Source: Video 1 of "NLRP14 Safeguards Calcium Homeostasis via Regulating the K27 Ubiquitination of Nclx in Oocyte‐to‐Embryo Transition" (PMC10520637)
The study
The authors made Nlrp14 knockout mice and compared control and knockout eggs. They also swapped the spindle–chromosome complex between control and knockout eggs, and recorded calcium after artificial (parthenogenetic) activation.

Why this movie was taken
To record calcium in metaphase-II mouse eggs during activation without sperm, in calcium-free medium with 10 mM strontium chloride. Which eggs and indicator are shown is unsure. The supplement lists control eggs and mitochondrial calcium, for which the paper uses Mt-GCaMP6s. The main text instead cites Videos 1 and 2 for spindle-exchanged eggs; Video 1 would then probably be control cytoplasm with a knockout spindle, and the dye probably Fluo-4 or Fluo-8 for cytoplasmic calcium. Either way green is the calcium indicator, brighter when calcium rises. One confocal time-lapse field with four eggs; the inset at top right is an overview of the field. The clock runs from 0 to 3 h 59 min 30 s, about 30 s per frame over 480 frames. Scale bar 50 (unit not printed, presumably µm).

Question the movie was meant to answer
How does the calcium signal in each egg behave over time during activation?

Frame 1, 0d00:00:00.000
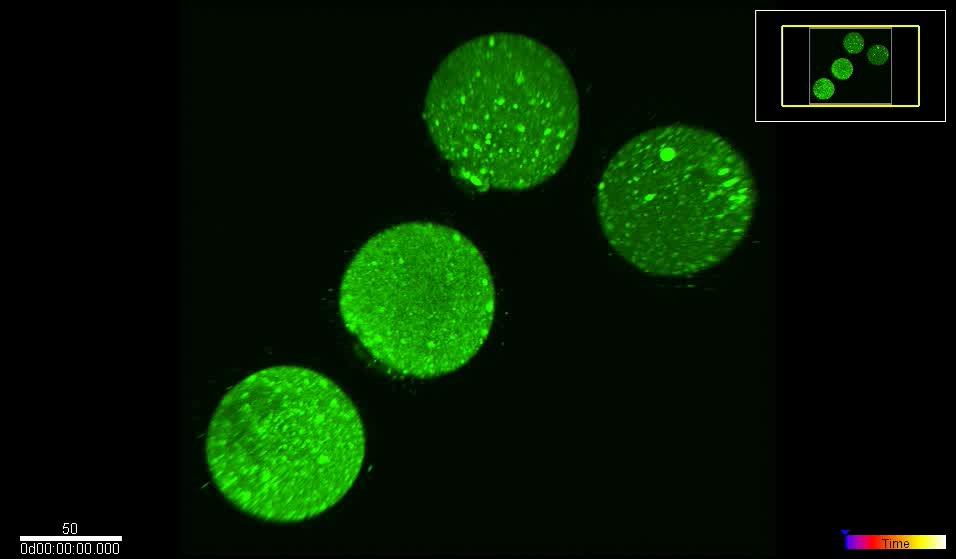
These are four mouse eggs, each about 80 µm across, presumably still held at metaphase II by EMI2, which blocks the APC/C and so keeps cyclin B–CDK1 active. Sperm normally end this arrest with PLCζ, which drives IP3 production and repeated calcium release from the ER through IP3 receptors. Each rise activates CaMKII, leading to EMI2 destruction, and mitochondria take up part of the calcium and supply ATP to pump it back. Strontium replaces the sperm: in other work it enters through TRPV3 channels and sensitises the IP3 receptor without making more IP3 (PMC7846092). Without external calcium, the eggs must recycle their own stores, perhaps topped up with strontium, so the movie probes release, clearance and store capacity.

At the start, all four eggs are round, intact and uncleaved. Signal fills each egg, but two neighbours are brighter throughout, while the other two have a dimmer background with bright puncta. This could reflect different calcium levels, but uneven indicator loading or expression is equally possible, and one frame cannot tell resting calcium from a rise already under way. The puncta may be mitochondrial clusters if the reporter is Mt-GCaMP6s, or dye trapped in organelles if it is cytoplasmic. Each egg must therefore be compared with its own baseline.

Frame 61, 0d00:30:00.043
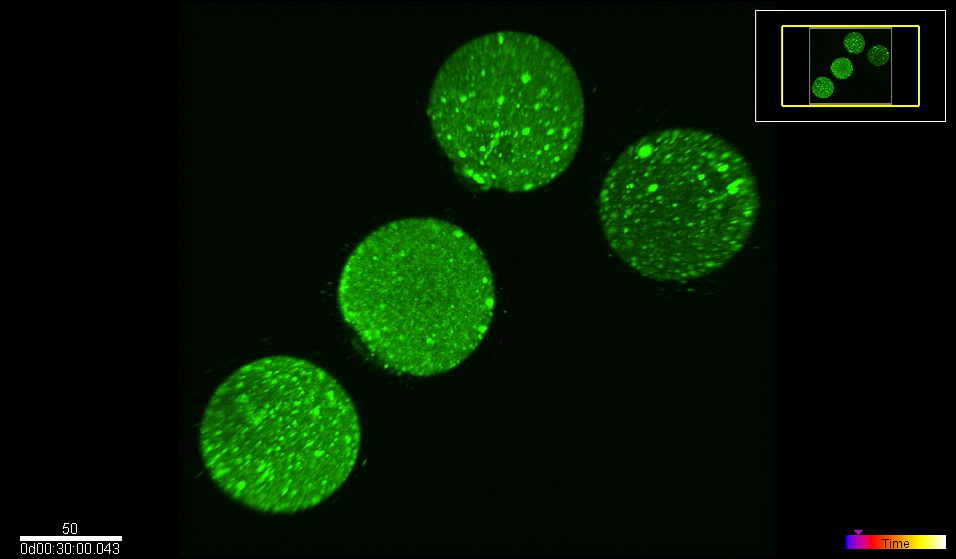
All four eggs release calcium repeatedly within the first half hour, each on its own clock. The dimmest egg starts already raised, falls at about 2:30 and fires again near 7:30, 15:30 and 23:30. The egg beside it stays raised until about 6:30, then fires near 9, 16 and 22:30. In the brighter pair, the inner egg rises within the first minute and again near 10:30 and 19:30, and the farthest, outer egg near 4:30 and 19:30. Each rise fills the whole cytoplasm within about 30–60 s and lasts 2–4 min, as expected if strontium-sensitised IP3 receptors empty the ER and SERCA refills it. Strontium can itself bind such indicators, so part of each rise may not be calcium.

The two dimmer eggs cycle every 7–9 min and the brighter pair every 9–15 min, so resting brightness does not predict activity. Between rises the diffuse signal sinks in the brighter pair, which could be falling calcium, but bleaching or dye loss is equally possible. In the dimmest egg a large bright body moves about 13 µm towards the margin while the outline stays still, which fits rotation or cytoplasmic flow. No egg has visibly extruded a second polar body, so meiotic exit is not yet shown.

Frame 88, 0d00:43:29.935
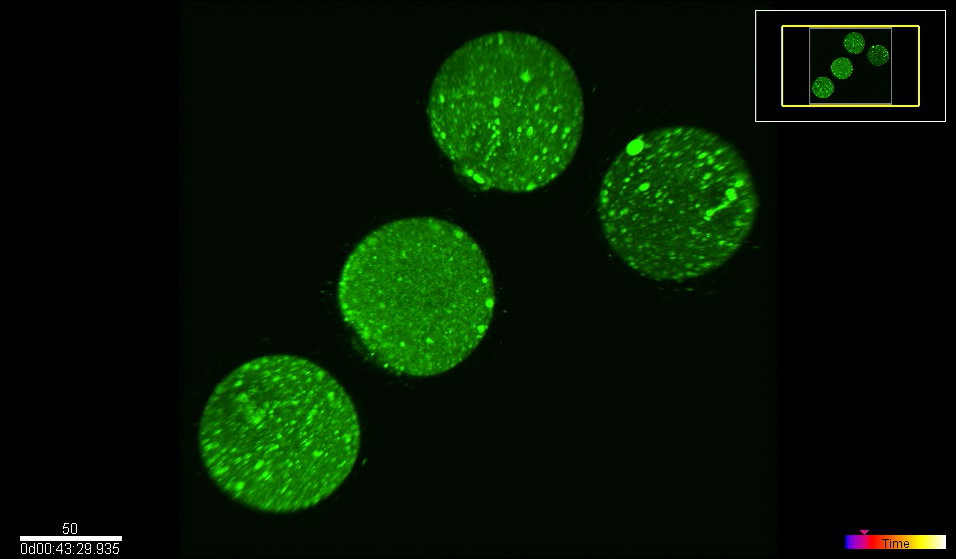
All four eggs release calcium again. The egg beside the dimmest one fires near 30:30 and 40:30, the inner egg of the brighter pair near 31:30, the dimmest egg near 32:30 and the outer egg of the pair near 35:30. Each whole-cell rise is cleared within about 2–4 min, which fits SERCA refilling the ER after IP3-receptor release, so stores remain usable without external calcium, perhaps helped by incoming strontium. The gaps are now about 8–10 min in the two dimmer eggs, 12 in the inner egg and 16 in the outer one, longer than at the start in three of the four. The near coincidence around 30–33 min is probably chance, because the onsets differ by up to two minutes and do not stay aligned.

In the dimmest egg, several bright bodies shift together by about 5 µm, the largest reaching the margin, while the outline barely moves. This favours rotation or bulk cytoplasmic flow over separate transport of each body, and does not indicate a calcium change. No egg shows a new polar body, so completion of meiosis II remains unseen.

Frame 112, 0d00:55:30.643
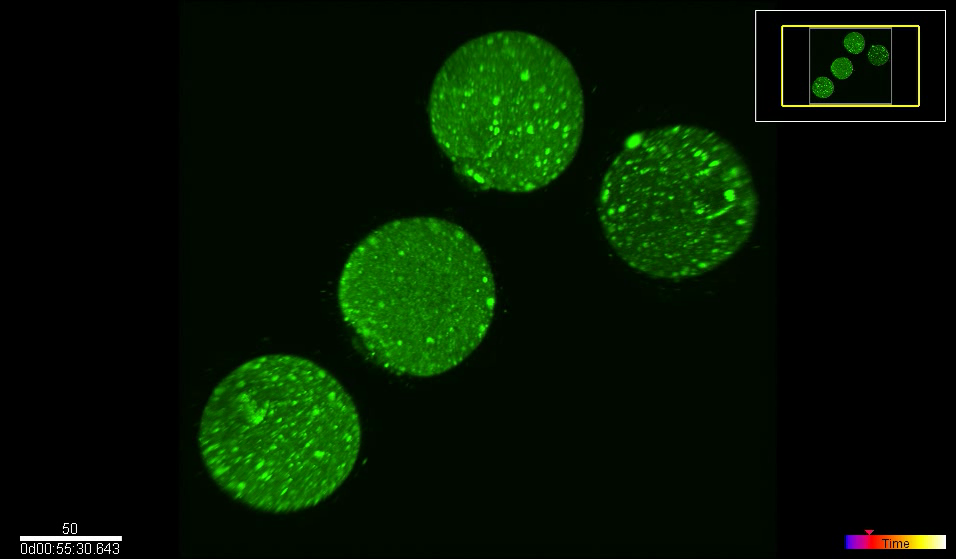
Three of the eggs release calcium in this interval, while the outer egg of the brighter pair stays between releases. The dimmest egg and the inner egg of the pair both rise near 44:00 and are down within about 3–4 min, and the egg beside the dimmest one rises near 54:00 and is still raised at 55:30. Their gaps have stretched to roughly 11.5, 12.5 and 13.5 min, so the oscillation is slowing in all three, perhaps because the ER refills more slowly or IP3 receptors become less sensitive. The outer egg has been quiet for about 20 min since its last rise. Between rises the baseline of the brighter pair dims steadily, which fits bleaching or dye leakage at least as well as falling calcium.

The dimmest egg keeps reorganising inside. One bright body fades out within a few minutes, more likely carried out of the focal plane than emptied, while the large marginal body moves about 2 µm farther outward and sits in a slight bulge of the outline. Continued rotation or cortical flow would explain both. The bulge is too small and its contents too uncertain to call a second polar body, so meiotic exit remains unshown in all four eggs.

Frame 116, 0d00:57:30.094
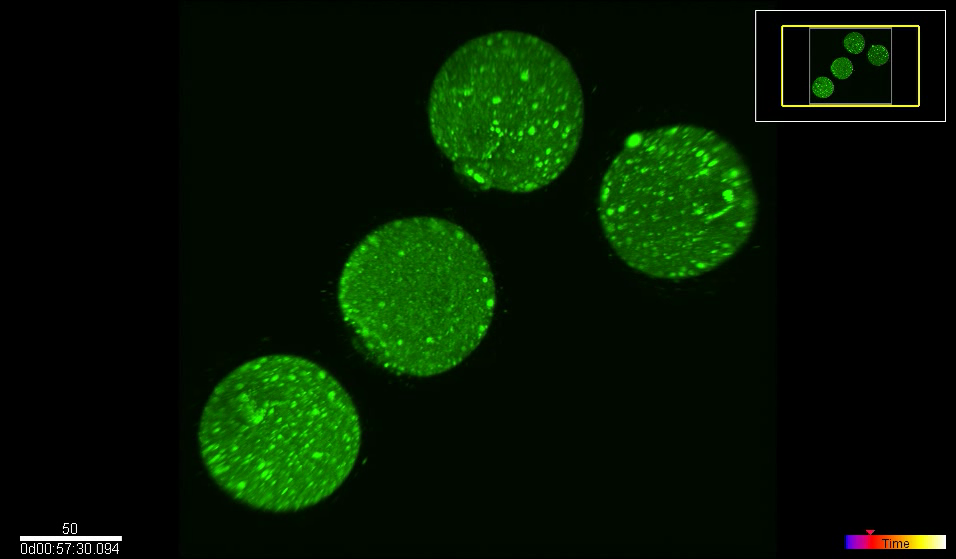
The dimmest egg fires another calcium release, again probably strontium-sensitised IP3 receptors emptying ER stores throughout the cell. Its diffuse signal stays low until 57:00, then lifts by about a quarter across the whole egg within one 30 s step, while its bright bodies hold position, so neither rotation nor a focus shift explains it. In other work fertilization calcium waves cross rodent eggs in about 1–10 s (PMC10741559), so this sampling would miss any starting point. The gap since its last release, about 13.5 min, is longer than its 8 min gaps at the start.

The outer egg of the brighter pair rises separately at 56:00, about 20 min after its last release, and is fading by 57:30 as pumping clears the calcium. The egg beside the dimmest one is back near its baseline by 57:30, finishing the release it began near 54:00, and the inner egg of the pair changes little. These different timings argue against an illumination change and for independent release in each egg. The marginal body is unchanged, and no egg clearly forms a new polar body.

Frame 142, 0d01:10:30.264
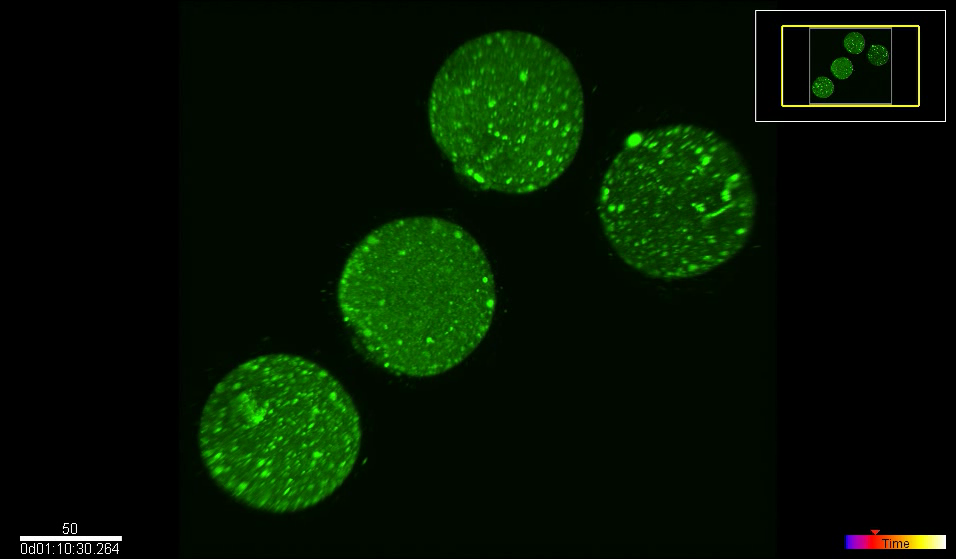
The dimmest egg clears the calcium it released at 57:30. Its diffuse signal slopes down gently for about two minutes, drops abruptly at about 1:00:00 and stays low through 1:10:30. A transient with a sloping plateau and a sharp end fits IP3 receptors staying partly open and then closing together, after which SERCA refills the ER, with mitochondria perhaps taking up a share. The farthest egg of the brighter pair also finishes its decline by about 1:00:00, its puncta staying in place, and shows no new rise.

Its inner neighbour releases calcium at 1:06:00: the whole cytoplasm brightens within one 30 s step and is near baseline by about 1:09:30. This comes 22 min after its release at 44:00, roughly twice its earlier gap, so this egg too is slowing. The egg beside the dimmest one shows no release, and its marginal bulge persists. The dimmest egg's marginal body is unchanged, leaving meiotic exit unshown.

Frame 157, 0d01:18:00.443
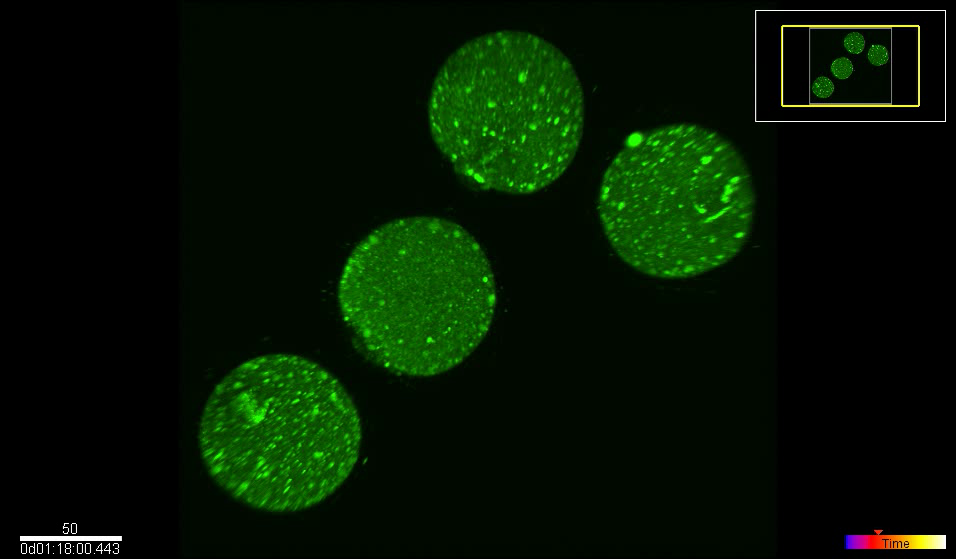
Three eggs release calcium in turn. The outer egg of the brighter pair fires at 1:11:00, 15 min after its last release, and is cleared by about 1:14:00. The egg beside the dimmest one fires at 1:14:30, its whole cytoplasm brightening within one step and returning by about 1:18:00. The dimmest egg then fires at 1:18:00, lifting by about a third throughout while its large bodies hold position. Strontium-sensitised IP3 receptors opening together would explain each, and repeated full-sized releases show that the ER keeps refilling without external calcium.

The two dimmer eggs have slowed the most: both have waited about 20 min since their last release, against 7–9 min at the start. The outer egg's gaps, by contrast, have stayed near 15–20 min. The inner egg shows no rise here. When the egg beside the dimmest one releases calcium, the bright tip of its marginal bulge hardly brightens, so the bulge probably does not share the egg's cytoplasm; a first polar body or trapped fragment would fit. No egg has visibly formed a new polar body.

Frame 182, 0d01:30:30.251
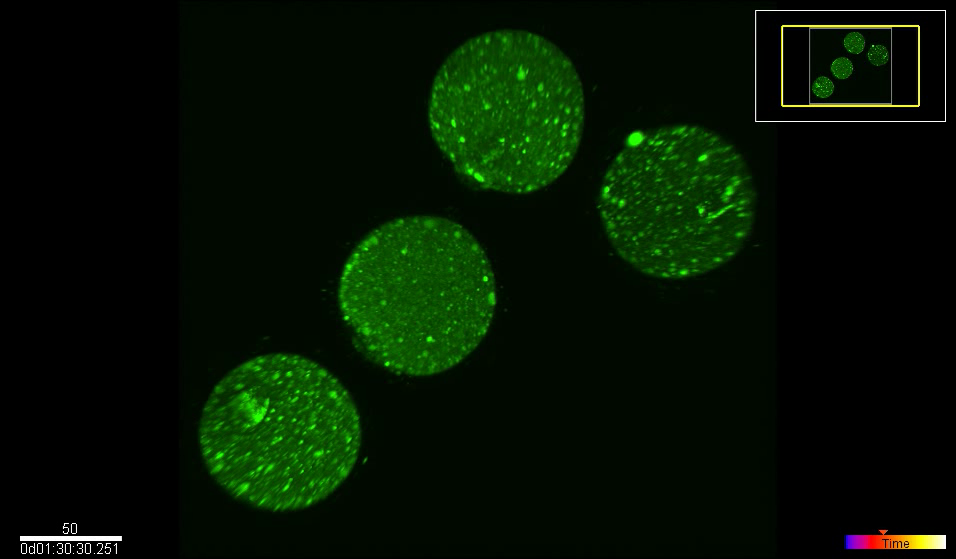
The dimmest egg is clearing its latest calcium release. Its diffuse signal is still raised at 1:20:00, near baseline by 1:21:00 and low through 1:30:30. That is again a transient of about 3 min, the same as its releases in the first half hour, so pumping (probably SERCA re-uptake into the ER, with some mitochondrial uptake) shows no weakening. What has changed in this egg is the wait between releases, not their length, which points to refilling or IP3-receptor sensitivity as the slow step.

The inner egg of the brighter pair fires at 1:24:00, 18 min after its release at 1:06:00. Its whole cytoplasm brightens and is near baseline by 1:26:30, while its neighbours do not brighten with it. Its outer partner has now been quiet for about 20 min and shows no rise yet, and the egg beside the dimmest one only dims slowly, which could be bleaching. No new polar body is visible.

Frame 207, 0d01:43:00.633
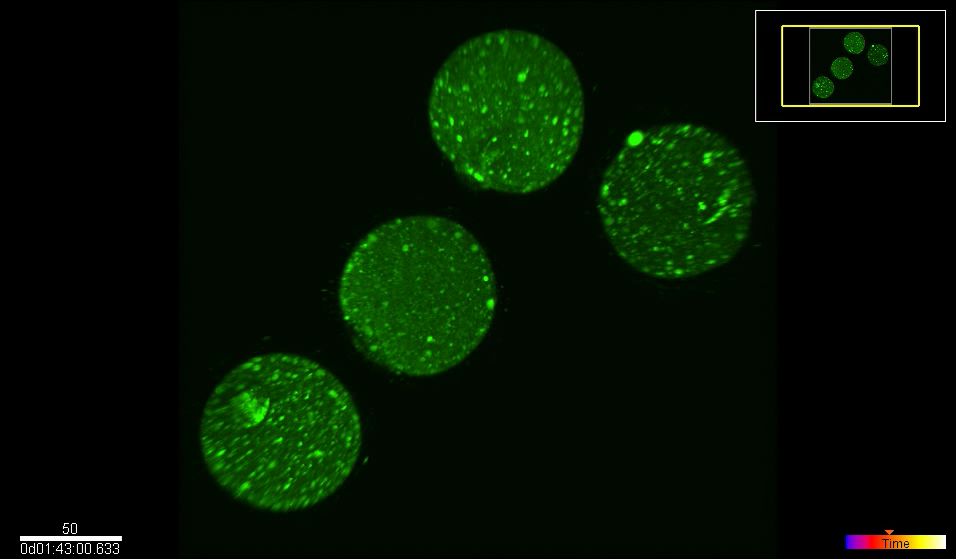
Three eggs release and clear calcium, each on its own schedule. The outer egg of the brighter pair fires at 1:31:00 and is down by about 1:33:30, 20 min after its last release. Its inner neighbour fires at 1:36:00 and is down by 1:38:30, only 12 min after its rise at 1:24:00, so its cycle shortens again after the long gaps. The egg beside the dimmest one fires at 1:41:00, its whole cytoplasm brightening by over a tenth, 26 min after its previous release. IP3-receptor opening and SERCA refilling would explain these cycles, and their irregularity suggests that each egg reaches its release threshold independently.

The dimmest egg stays low throughout, 25 min after its 1:18:00 release, its longest wait so far. Slower store refilling or less sensitive IP3 receptors could delay the next one. The bulge on the egg beside it again does not brighten with that egg. No new polar body is visible, so meiotic exit remains unshown.

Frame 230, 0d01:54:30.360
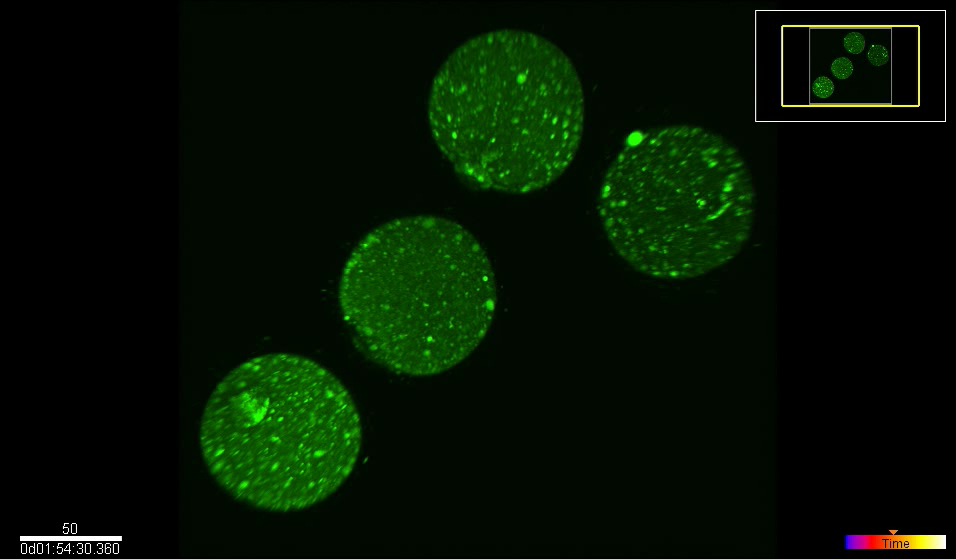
The dimmest egg releases calcium once more: its diffuse signal lifts across the whole cytoplasm at 1:43:30 and is back near baseline by about 1:46:30, while its bright bodies stay in place. Its gap has lengthened again, to about 25 min after gaps of 13.5 and 20 min, so its oscillation is slowing steadily, perhaps because the ER refills more slowly or IP3 receptors become less sensitive. The rise is at least as large relative to baseline as the earlier ones, and it clears within about 3 min, which argues against emptied stores and failing pumps.

The inner egg of the brighter pair fires at 1:47:30 and is down by 1:49:30, 11.5 min after its last release. Its outer partner fires at 1:54:30, about 23 min after its 1:31:00 release, so it too keeps cycling independently. The egg beside the dimmest one shows no rise. Its marginal bulge persists, and no new polar body is evident.

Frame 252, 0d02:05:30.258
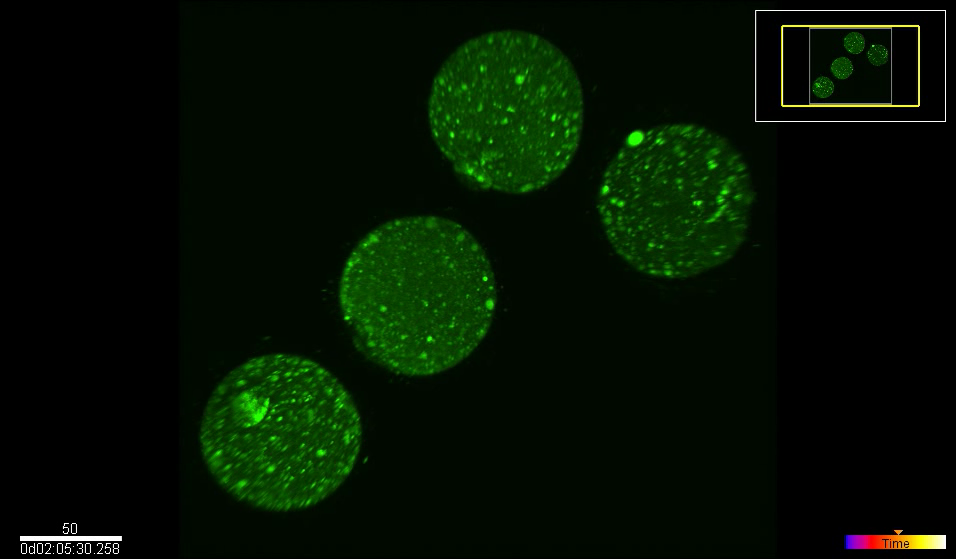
The outer egg of the brighter pair finishes the release it had begun at 1:54:30. Its diffuse signal slopes down for about 2.5 min, is near baseline by 2:00:00 and quiet through 2:05:30, while its puncta hold position. IP3 receptors closing and SERCA refilling the ER would explain this decline, as before. The egg beside the dimmest one fires at 2:02:30, its whole cytoplasm brightening by about 15% and returning by 2:05:30, some 21 min after its last release. After two hours without external calcium, neither egg's pumps show obvious failure.

A compact cluster in the outer egg stands out as the surrounding signal falls. It has gathered from a looser patch over the past hour and barely brightened when the egg released calcium. It could be densely packed organelles with little free cytoplasm, or a separate body such as a polar body seen face-on.

The inner egg shows no rise, and the dimmest egg stays low, as its lengthening gaps would predict. Its elongated internal body loses its smooth outline by 2:05:30, probably through rotation or focus and not calcium. No new polar body is clearly forming.

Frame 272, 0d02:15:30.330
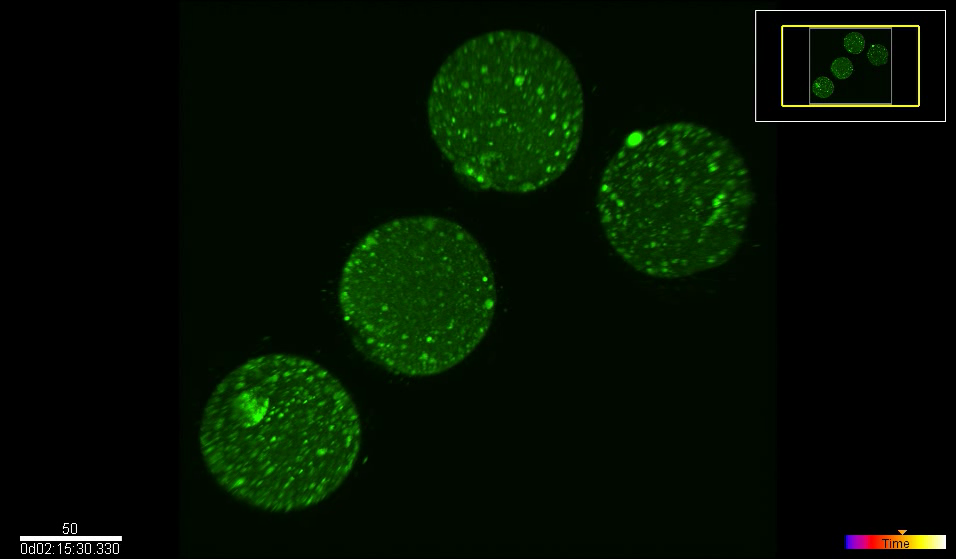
The inner egg of the brighter pair releases calcium again: its diffuse signal lifts throughout the cytoplasm at 2:06:00 and is back near baseline by 2:09:00, while its puncta stay in place and its neighbours do not brighten with it. IP3 receptors opening, then SERCA refilling the ER, would explain a rise cleared within about 3 min, so this egg still has usable stores after two hours without external calcium. The gap since 1:47:30 is about 18 min, longer than the 11.5–12 min before it, so its rhythm is irregular and wanders between short and long cycles.

The outer egg stays near baseline, about 21 min after its last release, so another is roughly due. The dimmest egg shows no release 32 min after its last, its longest wait so far; slower ER refilling or less sensitive IP3 receptors remain the likeliest reasons. The egg beside it shows no rise, and its marginal bulge and the outer egg's compact cluster persist without visible polar-body formation.

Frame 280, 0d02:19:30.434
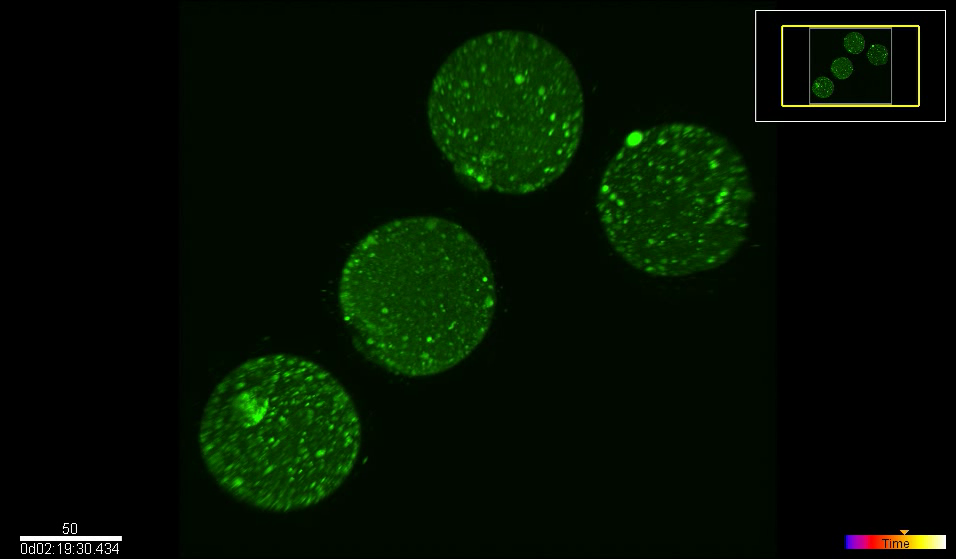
The two eggs that seemed due both release calcium. The outer egg of the brighter pair lifts throughout its cytoplasm at 2:16:00, slopes down to about 2:19:00 and then drops to near baseline. The dimmest egg is still low at 2:16:30, is bright throughout by 2:17:00, then declines only gently for two minutes before falling sharply at about 2:19:30, with its bright bodies in place. Calcium-induced opening of IP3 receptors would give the fast rise. The sloping plateau suggests release nearly balanced by SERCA and perhaps mitochondrial uptake until the receptors close, although an indicator near saturation would also flatten the top.

The outer egg keeps its roughly 20 min rhythm. The dimmest egg has waited about 33 min, after gaps of roughly 13.5, 20 and 25, so it is still slowing. Yet this rise is its largest relative to baseline so far, which argues against a shrinking store; a rise in release threshold or slower priming fits better. The near-coincidence is probably chance, since the onsets differ and the two other eggs stay steady. No new polar body is visible.

